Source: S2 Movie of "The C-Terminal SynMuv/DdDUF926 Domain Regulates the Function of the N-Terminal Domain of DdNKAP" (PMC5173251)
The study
The authors characterise DdNKAP, the Dictyostelium counterpart of the mammalian nuclear protein NKAP. They express the full-length protein or parts of it, fused to GFP, in the AX2 wild-type strain and test localisation, binding partners, RNA binding, gene expression, growth, development and cell movement.

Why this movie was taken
It is one of three chemotaxis movies (AX2, GFP-DdNKAP and GFP-DdN-NKAP, which lacks the C-terminal domain). This one shows AX2 cells expressing full-length GFP-DdNKAP from the actin 15 promoter. Cells were starved in shaking buffer for several hours (exact time for this file not stated), dissociated by pipetting, diluted and placed on a glass coverslip. A glass micropipette filled with 0.1 mM cAMP, a chemoattractant, enters from the right. Single panel, transmitted light, 20x objective; GFP is not shown. The methods give one image every 30 s; no clock or scale bar is visible.

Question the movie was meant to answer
How do cells expressing full-length GFP-DdNKAP behave over time, in shape, movement and arrangement, when a cAMP-filled micropipette is present?

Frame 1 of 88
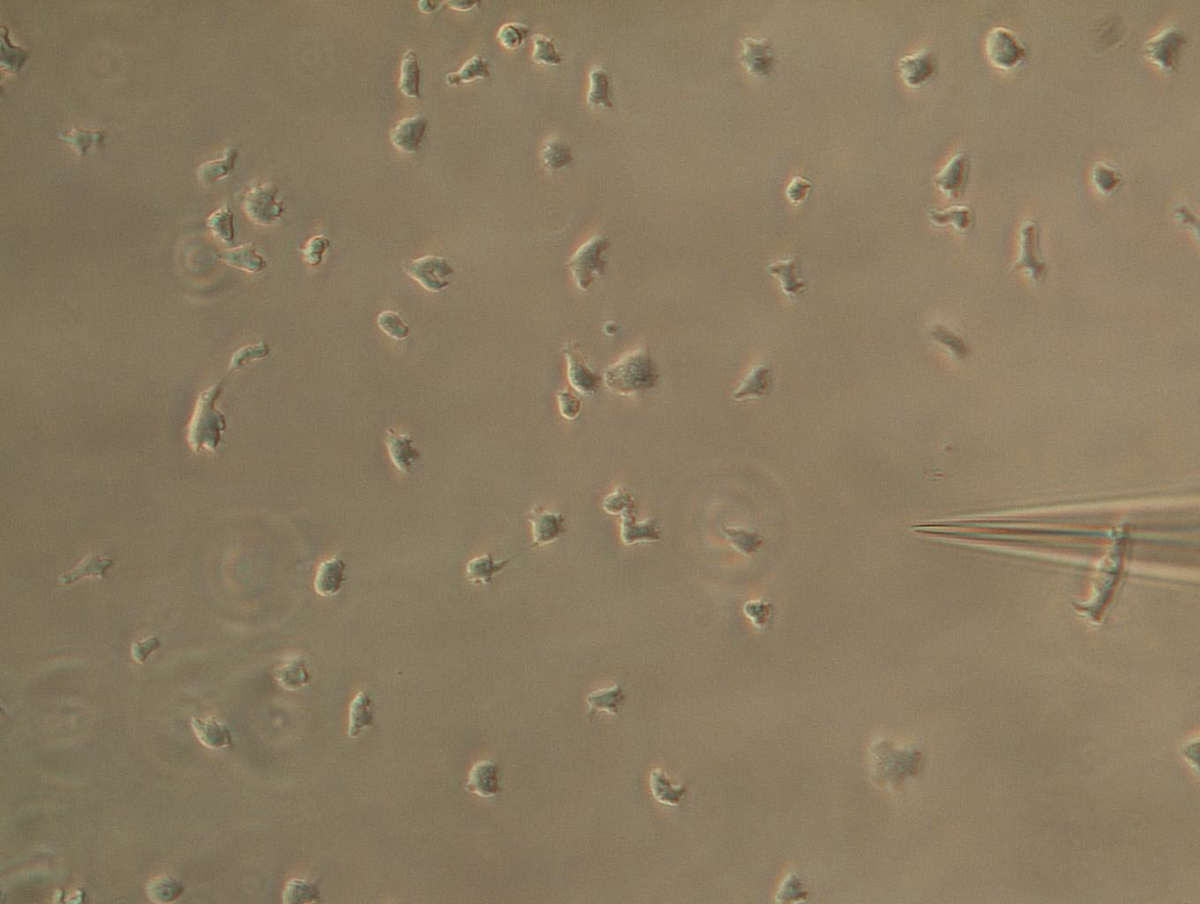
These starved Dictyostelium amoebae are mostly single and not yet organised around the cAMP source. Starvation normally switches on the aggregation programme: cells make the cAMP receptor cAR1, adenylyl cyclase, secreted phosphodiesterase and adhesion proteins. In other work, cAMP binding to cAR1 acts through G proteins to bias Ras, PI3K and actin assembly toward the source, while myosin II contracts the rear and sides. Competent cells become long and polarised, and they relay cAMP to followers, which join head to tail in streams.

Leaking cAMP from the micropipette supplies an external gradient. The test is whether cells carrying extra full-length GFP-DdNKAP can read it. Since NKAP is a nuclear protein linked to RNA, any effect on movement would probably be indirect, through expression of these genes; the fusion itself is not visible here.

Now the cells lie scattered, with a few pairs or small contacts and no streams. Most are compact or angular with several short projections, and only a few are elongated, pointing in different directions. Some have ragged edges facing the tip, but one frame cannot show a directed response. The shapes suggest weak polarity, from incomplete development or from recent dissociation and settling. A few broad, granular cells may be multinucleate or flattened.

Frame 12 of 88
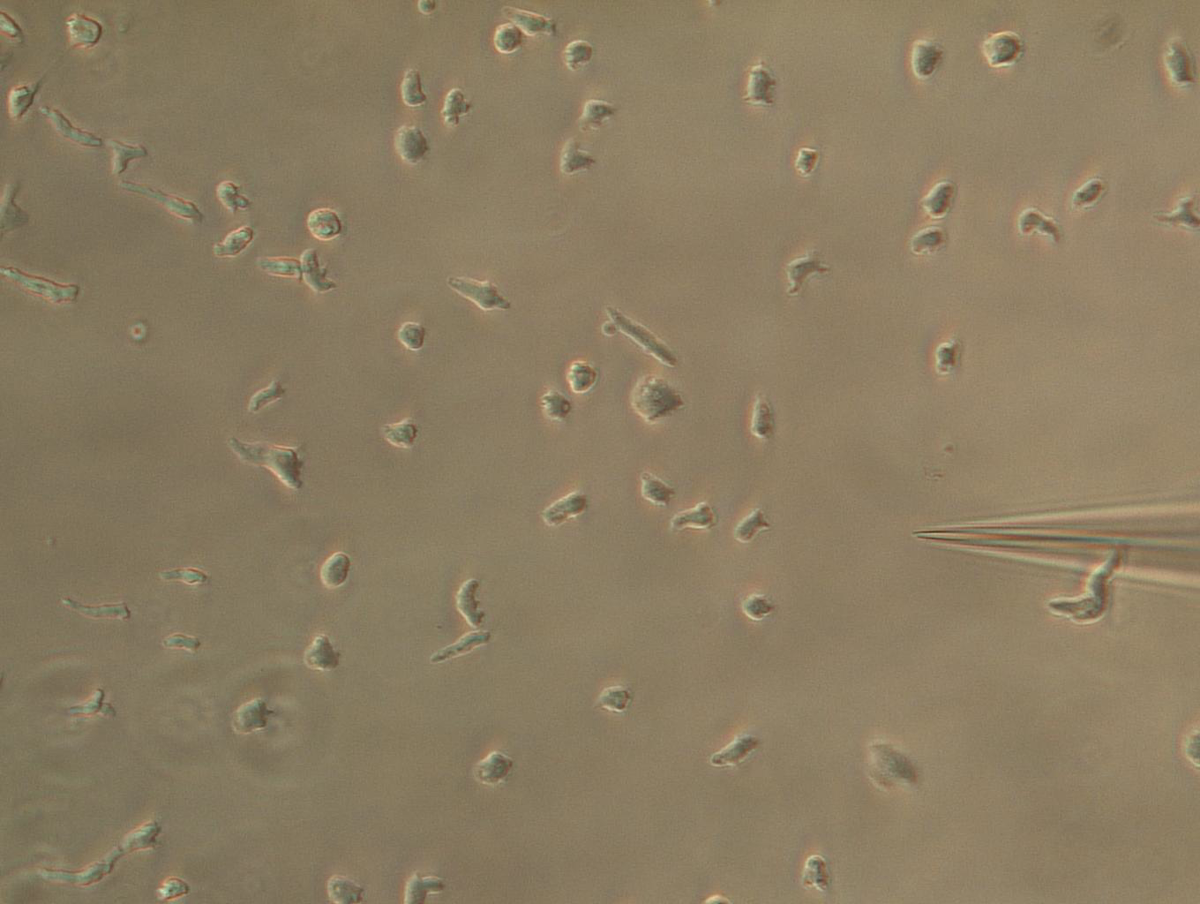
A subset of the cells has polarised and begun moving toward the cAMP source, so at least some cells carrying GFP-DdNKAP appear able to read the gradient. Over roughly 5.5 min at the stated interval, slender cells enter from the side far from the pipette, pointing broadly tipward, and some line up in a loose head-to-tail file. One mid-field cell turns from compact to rod-shaped and advances about two body lengths toward the tip. A large cell tethered to a neighbour pulls free and heads the same way. Such shapes probably reflect one dominant actin-rich front with myosin II suppressing the sides; the file suggests cAMP relay, though contact-following could produce it too.

Most cells nearer the tip remain compact and barely advance, so the ragged edges noted earlier were not lasting fronts. Uneven development could explain this split, as could near-saturated receptors close to the tip.

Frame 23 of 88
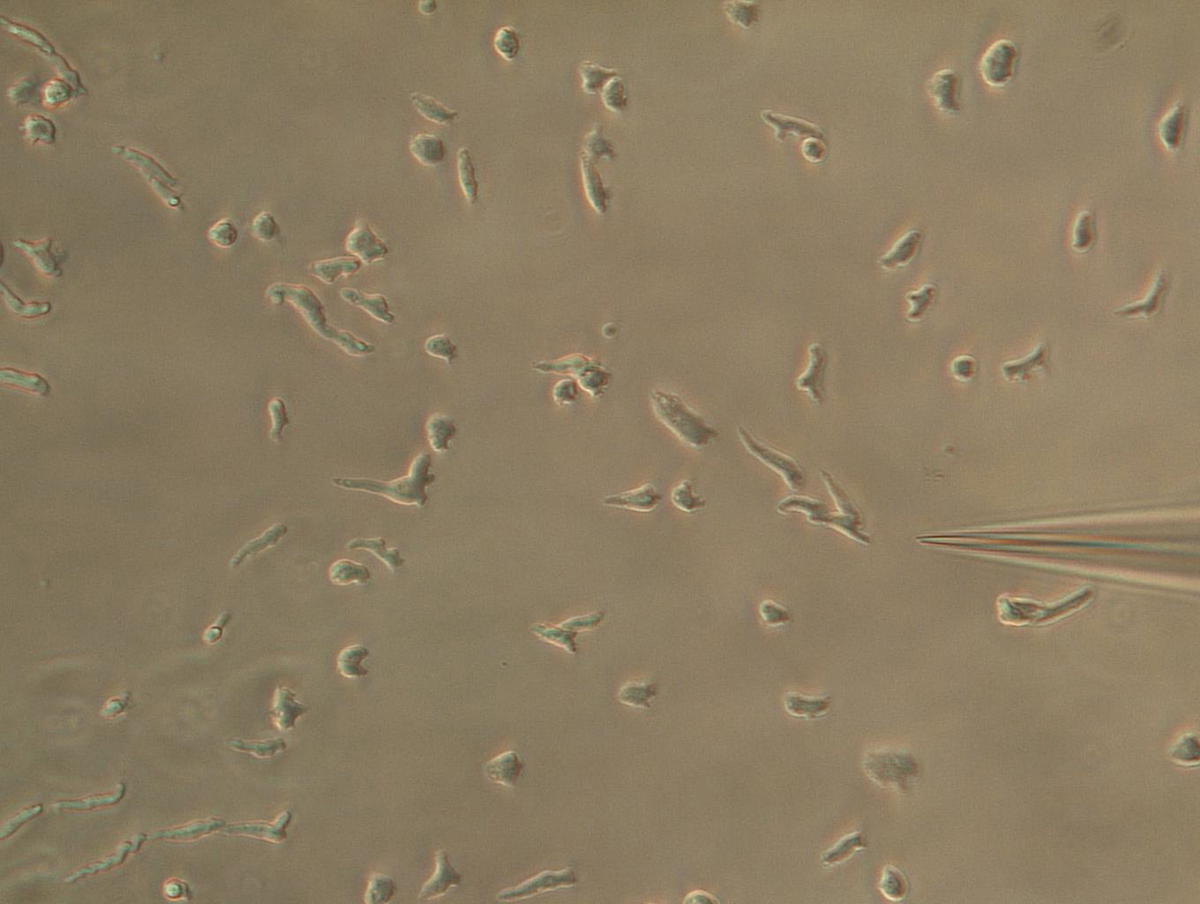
Cells on several sides of the tip are now polarising and converging on the cAMP source, stronger evidence for chemotaxis than the one-sided entry seen before. Ahead of the tip, a compact cell stretches into a slender rod, briefly shortens, then re-extends and reaches a contacting group whose leading edge is now about one body length from the pipette; the earlier rod-shaped cell advances about two body lengths and closes in just behind them. The broad granular cell elongates tipward, and branched cells above and one below also move inward. This late response weakens my suggestion that saturated receptors held nearby cells back; slow polarisation or incomplete development now seems likelier.

Polarity is still imperfect. The large cell, once tethered, advances but ends with a forked front, probably competing actin-rich pseudopods, and another elongated cell stalls against two rounder ones. The far upper file loosens into a cluster, whereas a lower file gains length with cells head to tail, consistent with relay plus adhesion. Several round cells barely move, and no mound has formed.

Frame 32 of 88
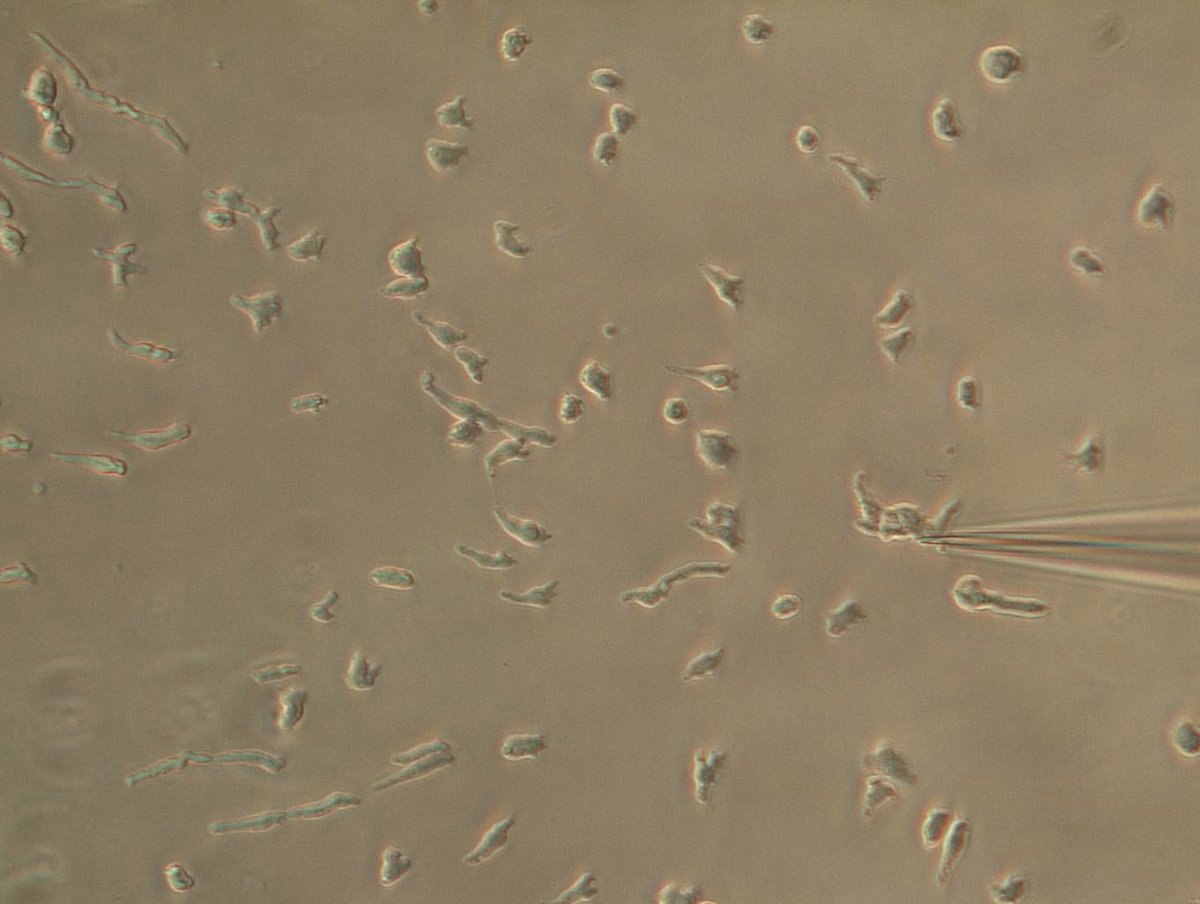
The leading cells have reached the cAMP source and are gathering around it, so at least some of these cells can follow the gradient to its peak. Over about 4.5 min, the group ahead of the pipette packs against the tip, and branched cells from above straighten, crawl in and join it, probably held by both cAMP and adhesion.

Farther out, slender cells keep advancing tipward and link up: a pair below the midline becomes one file, the lower file advances, and the long mid-field cell joins neighbours in a branched chain.

Two large cells come apart. The forked cell's competing fronts both win: its two arms crawl off in different directions and separate, one into the branched chain and one as a tapered cell, still joined by a long thin thread. That looks like traction-driven splitting of a multinucleate cell, unless two cells had been travelling pressed together. The broad granular cell narrows to a dumbbell and separates into two unequal, rounded cells that hardly advance, either by cytokinesis or by traction, so its elongation, which I read as polarisation, may have been the start of division. Many round cells above the pipette remain weakly responsive.

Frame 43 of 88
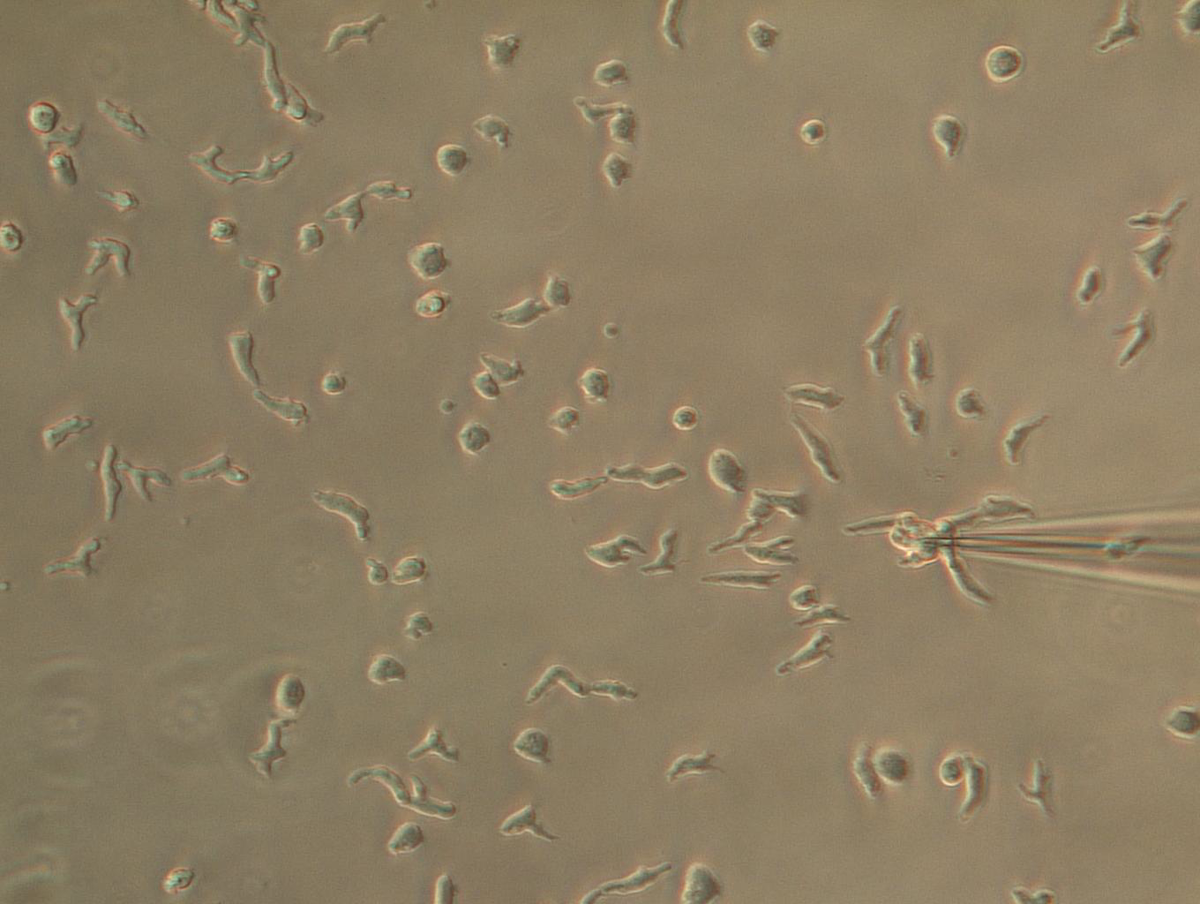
The cAMP source keeps drawing in the nearest cells from several sides, while movement toward it fades across the rest of the field. The group at the tip first rounds into a tight clump, then gains cells: the elongated cell beside the shaft swings round to join, a compact cell from below crawls in, and the leader of the nearby file stretches thin, detaches and attaches to the clump. Several cells above the pipette also lengthen, so some of the slow responders were probably late to polarise rather than unable to.

Across the middle of the field, mean tipward displacement falls to about a fifth or less within some 4 min. Straight files persist for about the first half of the interval, then many bend, shorten and break into single or branched cells pointing in different directions, although a new file enters from the upper edge at the left and lengthens. The adhesion I inferred is therefore not yet stable. Near the pipette a steady gradient probably keeps one front dominant, and cells there speed up again first; distant cells may depend on pulsed relay and lose polarity between pulses, though a weak external gradient or incomplete development could also explain this. Some round cells still barely move.

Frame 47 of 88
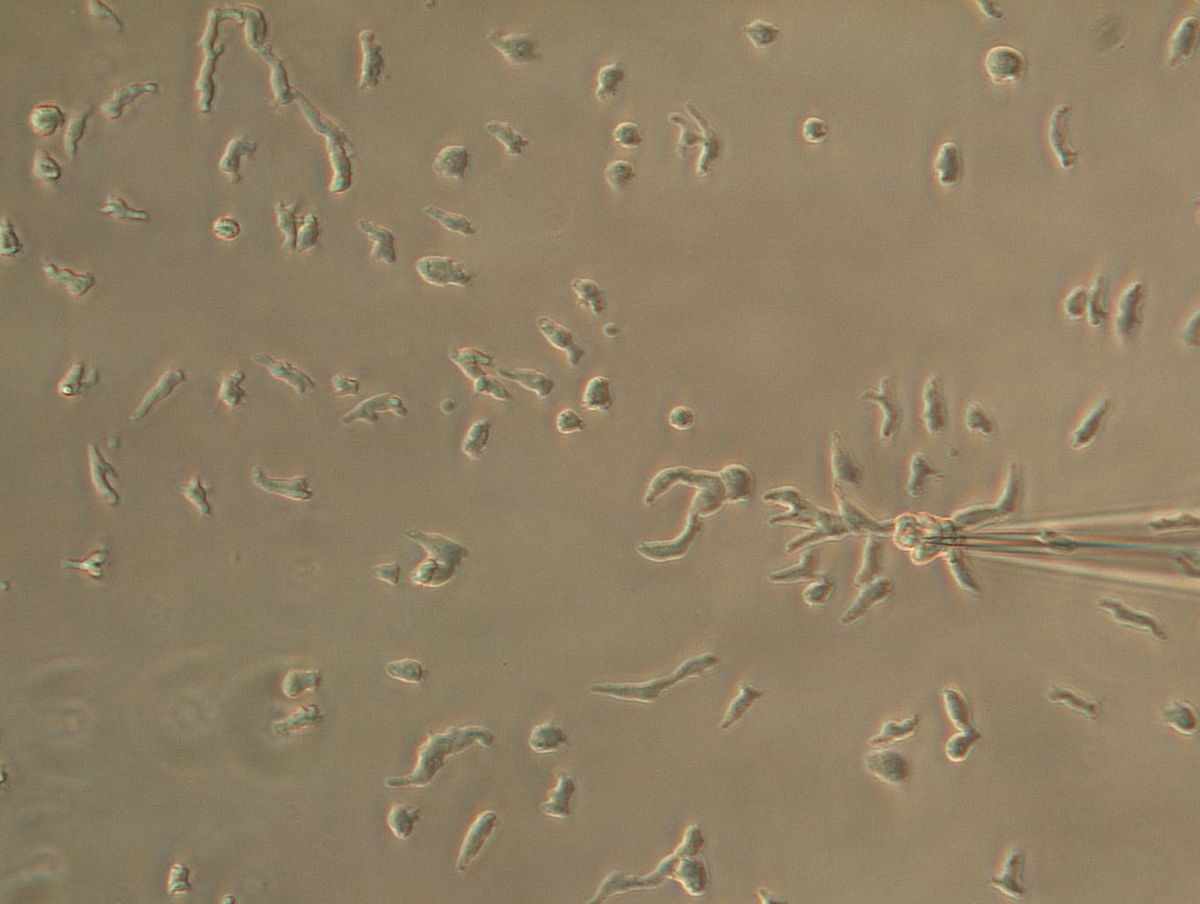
Distant cells that had almost stopped now surge toward the cAMP source together, as an outward relay wave would predict. Cells nearest the clump speed up first, those in the middle of the field about a minute later, and many elongate as they go. A three-cell file appears among them and breaks up within one image; the released cells branch, and some re-elongate in different directions. One surge cannot show a rhythm, and cAMP itself is unseen. The newly entered upper-left file lengthens into the field, two lower files persist, and two rounded mid-field cells elongate and begin moving, further supporting late polarisation.

The cells near the source are changing from separate arrivals into a short, branched stream. A slender cell already anchored to the clump becomes the trunk: one cell from above and others ahead attach along it, and two from below crawl up to it, pointing at the trunk as much as at the tip. This suggests that attached cells now attract followers, by relayed cAMP, adhesion or both. Just behind, several cells hook onto a broad oval cell, the larger product of the earlier split, which hardly advances, forming a curved chain that probably stalls there.

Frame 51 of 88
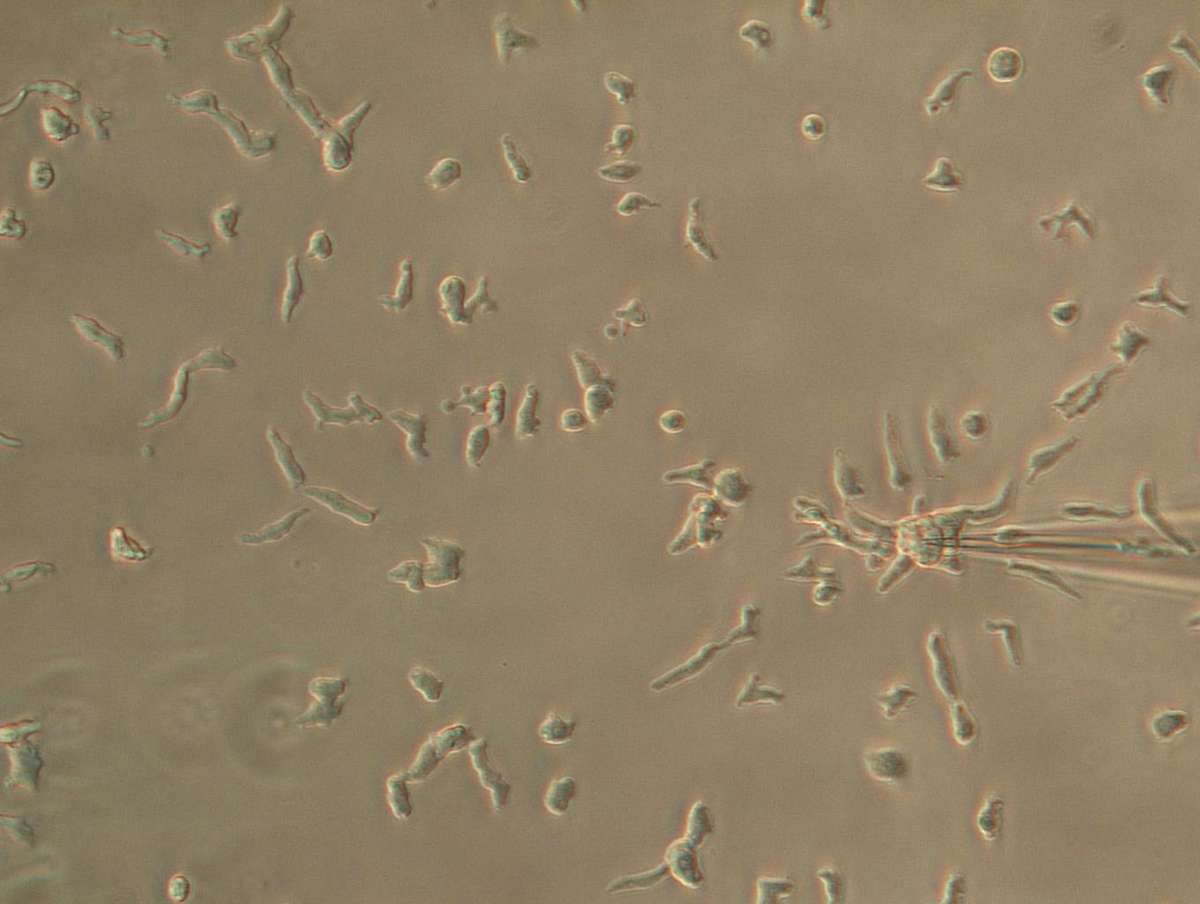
The cAMP source keeps recruiting cells, and its branched stream is shortening into the clump at the tip. Over about 2 min the clump broadens as attached cells crowd inward. Two cells above it lengthen and point at the tip, a cell below attaches, and others converge along the shaft and from farther above it. A pair below the pipette stretches head to tail toward the clump. Cells within reach of the source therefore still polarise strongly, although a few stay round.

The curved chain folds up against its oval cell, which barely moves, supporting my reading of a stall.

Farther out, the upper-left file loses its rear arm as a separate short file and its leader rounds up, so its earlier lengthening did not mean stability. Meanwhile a mid-left cell gains a follower at its tail, three slender neighbours draw close, and a single cell joins the lower file, bending it into an arch. Such exchange of partners probably reflects weak adhesion and local cAMP relay, though chance contacts could contribute.

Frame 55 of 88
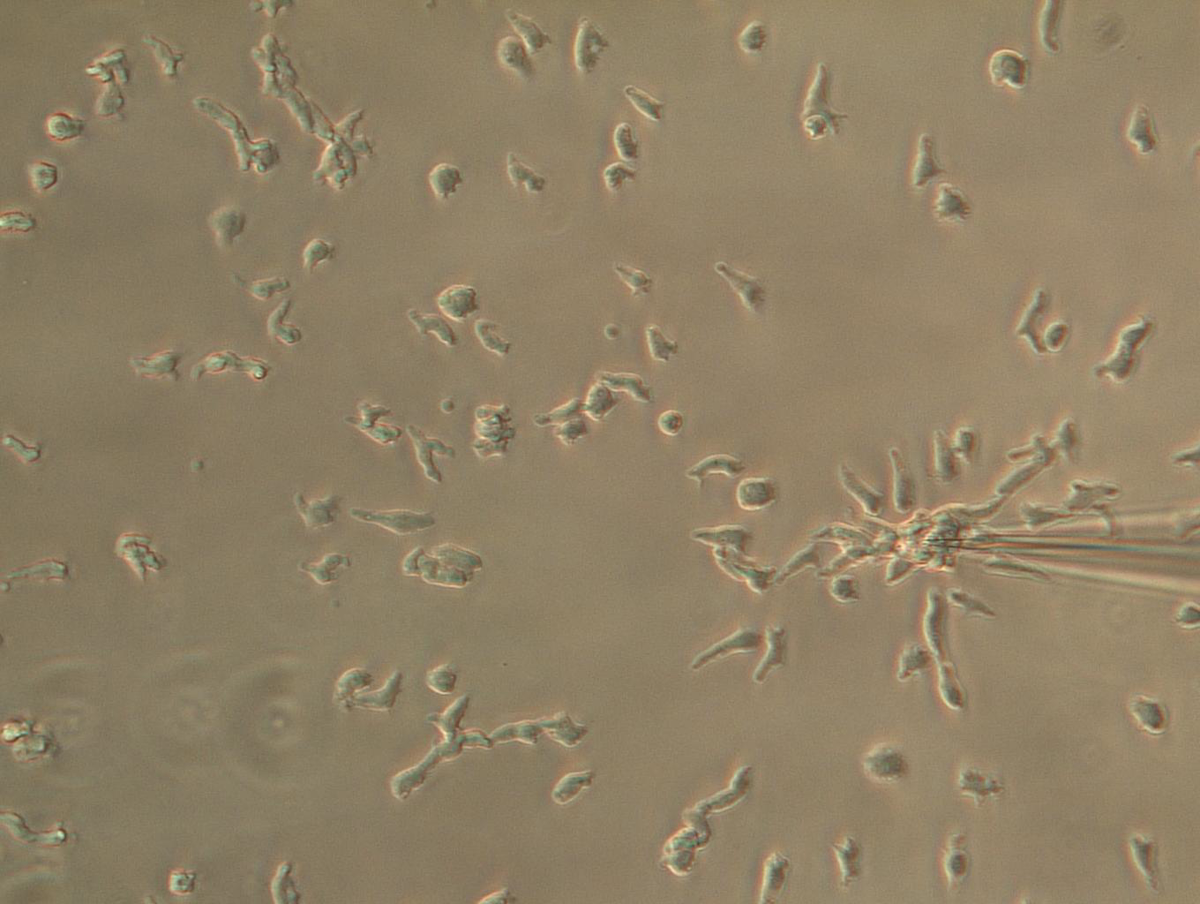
Distant cells surge toward the cAMP source a second time, about 4 min after the first surge. Within about 1.5 min tipward movement roughly triples in the middle and far field, with the farthest cells rising last, which fits a relay wave spreading outward, although individual cells differ widely in shape and cAMP is unseen.

The recruitment zone is also widening, as followers attach to already attached cells. A file leader from below the midline leaves its follower and crawls up to the stream ahead of the pipette. Cells above and behind the tip link into a second branch, the pair below the pipette closes in, and two slender cells above edge inward. This supports relay plus adhesion, though the pipette gradient alone could draw some of them. The cells folded against the oval cell stay balled up for about a minute, then leave it, stretch tipward and nearly reach the stream, while the oval cell stays put. I called this a stall; it was temporary.

Farther out, the arch breaks: its joining cell repolarises, turns toward a round cell and contacts it, then the file behind uncurls and reconnects through its tail, making a longer branched chain. Two of the three slender neighbours shorten, and the upper-left leader becomes ragged.

